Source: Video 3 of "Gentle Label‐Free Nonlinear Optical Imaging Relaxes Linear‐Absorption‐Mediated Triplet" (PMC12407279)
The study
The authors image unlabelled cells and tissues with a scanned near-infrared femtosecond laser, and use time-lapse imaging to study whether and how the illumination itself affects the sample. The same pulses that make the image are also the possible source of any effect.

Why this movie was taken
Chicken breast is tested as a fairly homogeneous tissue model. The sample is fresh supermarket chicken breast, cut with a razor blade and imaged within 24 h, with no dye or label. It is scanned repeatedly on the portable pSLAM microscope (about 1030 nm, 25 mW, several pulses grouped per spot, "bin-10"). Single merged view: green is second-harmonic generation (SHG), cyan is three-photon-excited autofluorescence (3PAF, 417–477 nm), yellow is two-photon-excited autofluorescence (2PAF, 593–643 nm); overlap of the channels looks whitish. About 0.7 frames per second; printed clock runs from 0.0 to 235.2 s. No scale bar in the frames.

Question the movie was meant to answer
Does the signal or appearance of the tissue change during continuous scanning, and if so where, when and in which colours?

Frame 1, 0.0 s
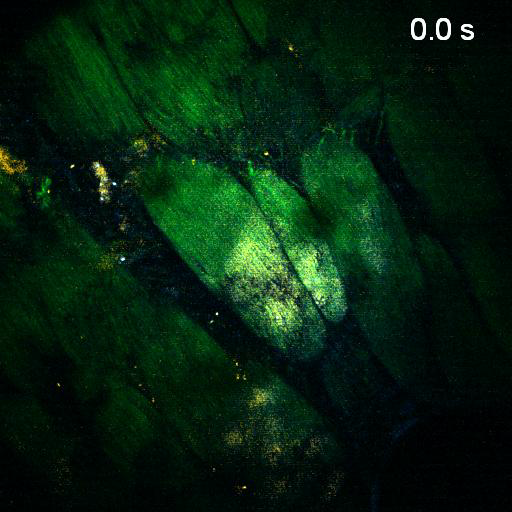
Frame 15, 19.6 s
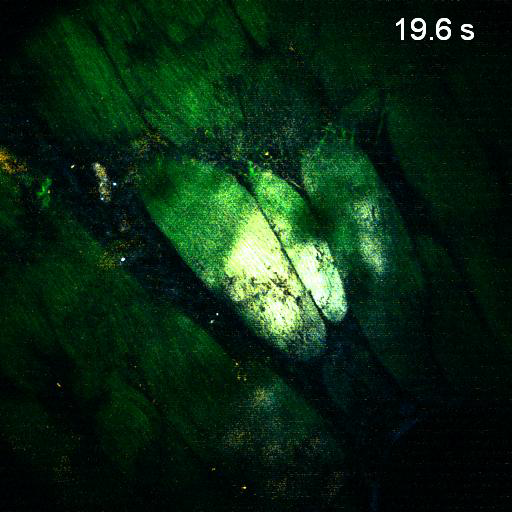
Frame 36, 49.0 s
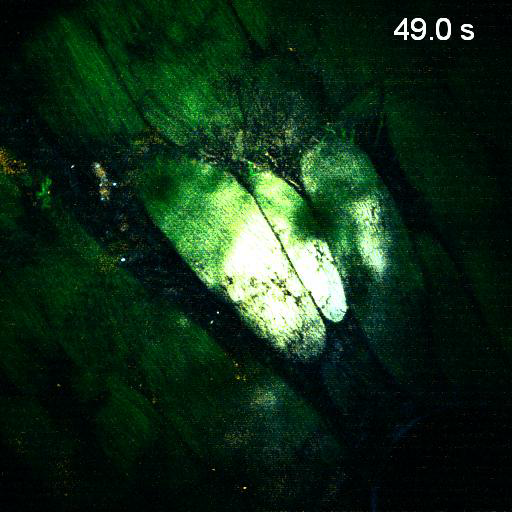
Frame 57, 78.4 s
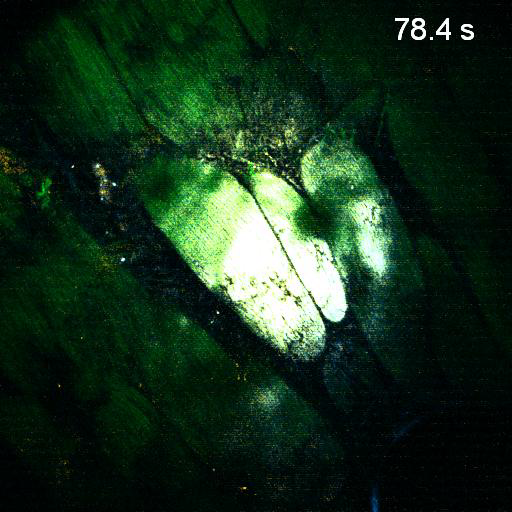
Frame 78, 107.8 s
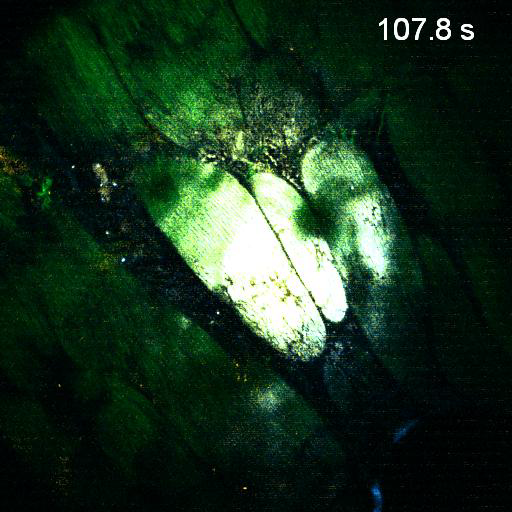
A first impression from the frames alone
The left pit opens in a band that was dark at the start, while a larger 2PAF mark beside it never opens. Seen: at frame 1 a speckled low-signal band crosses the bright patch. It is the last part of the core to fill in, turning 2PAF-tinted by roughly frames 77–140. The pit starts there at a small speck by frame 145. A larger, older, Y-shaped 2PAF mark a short distance away persists to the last frame without becoming a hole. So neither the earliest bright site nor the most conspicuous 2PAF mark predicts the hole. Inference: the dark specks could be pre-existing voids, absorbers or disrupted myofibrils that nucleate ablation or gas. This qualifies the notes' reading that the pit marks the most heavily altered spot.

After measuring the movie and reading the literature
One laser hole opens on a faint speck
In over-illuminated chicken muscle, one of two late holes opened on a small spot that had brightened late, while the other began at two points that did not meet the same test, and most such spots never opened.

The tests this claim needs (unclipped separate channels, many fields, third-harmonic or depth images of the specks) cannot be run on this movie, and the count speaks against a general rule: one pit of two, or one seed of three, began on a dark speck by the contrast test, while about nine of ten such specks in the left core never opened.

What is seen: the muscle core brightens under scanning until most of it is white, and then dark pits open. The band is real. In the first five frames it is about half to two-thirds as bright in red as the tissue on either side, and it still lags in blue at frames 115-119. The left pit begins at frame 139-140 and grows from 4 to 185 pixels by frame 160. Tissue movement at the site before opening is about half a pixel. The seed sits in a small speck, clear in frames 50-74, in a class covering about 2% of that fibre's core; the speck refills almost completely before falling again. In frames 1-5 this exact spot was near mid-rank in red and green, so "dark at the start" describes the band better than the pit's own pixels.

Two parts of the finding fail. The Y-shaped mark is not a strong 2PAF site: it is dimmer than its surroundings in every channel at each time sampled, and looks yellow because blue fills last. That it stays closed is therefore no argument against pits marking altered tissue. And a second pit opens in the right fibre within a few frames, from two seeds. One seed was ordinary bright tissue, 7 pixels from the nearest clear speck.

Against my sceptical reading: the other right seed, though not a speck by contrast, was in the lowest 1-4% of its fibre at frames 115-119 and had early dark specks 2-3 pixels away. A weak bias toward dim places remains possible. The opposite reading, that pits mark peak damage, cannot be tested because the display clips.

The paper stars both pits as cavitation in Fig. 2c, but does not mention the band, the Y mark or site selection; the Fig. S6 image could not be viewed. The other movies opened show other samples. The nearest opened paper shows fluorescence then bubbles in chicken breast (PMC10939229); another proposed overheated carbon particles behind late bubbles (PMC4208781).

Conclusion: known late cavitation, with one pit coinciding with a late-filling speck; cause untested.

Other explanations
(a) Dark specks are voids, absorbers or disrupted myofibrils that nucleate bubbles, about 25%. For: exact match of the left seed; low rank of the second right seed and early specks near it. Against: the first right seed is off-speck, most specks never open, n=2 pits, no absorption, THG or depth data.
(b) Pits mark the most altered spot, with the peak hidden by clipping, about 10%. For: the core is at 255, so a hidden peak is possible. Against: the left seed's cumulative displayed signal is low (8/3/3 percentile in its fibre; clipped) and it filled late.
(c) Loss of focus, drift or a compression artefact mistaken for a pit, about 5%. For: blue is blocky and the tissue shifts by about 2 px overall by the end. Against: the pits appear in R, G and B, grow steadily for about 20 frames and are starred in Fig. 2c.

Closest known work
Nearest opened: PMC10939229 (same group, chicken breast, 20 mW, 2.5 MHz, 60 fs): new 3PAF signal grows until bubbles form, spreading from centre to edge; attributed to photothermal plus photoionization effects. Same sequence; the passages read do not trace sites to starting texture.
PMC12407279 (opened; source): same movie, both pits reported as cavitation; no site tracing.
PMC4208781 (opened; rising autofluorescence as a photodamage marker in brain and other tissue, muscle sections in its supplement): late long-lived bubbles hypothesised to come from overheating on carbon particles made by the light. Same idea of local absorbers; not pre-existing specks.
PMC9643501 (not opened, abstract only): bubbles appear randomly around the laser focus in culture media.
Left as new: only the tracing of one pit of two to a late-filling speck.

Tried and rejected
A first null region covered the whole bright area including other tissue (21,142 px); replaced by one core mask per fibre (replaced by). Disc-footprint comparison with random positions, on that oversized mask, showed neither pit as dark. Cumulative autofluorescence up to opening is not decisive because of clipping. Whole-frame phase correlation gave channel-inconsistent shifts as the image brightened, so local tracking was used. Other movies as controls: wrong sample. Literature searches for speck-nucleated cavitation in tissue found none, but cover titles and abstracts of the open subset only. Not run: a joint random-position test for all three seeds with a window fixed in advance; many fields; unclipped channels; third-harmonic or depth images.

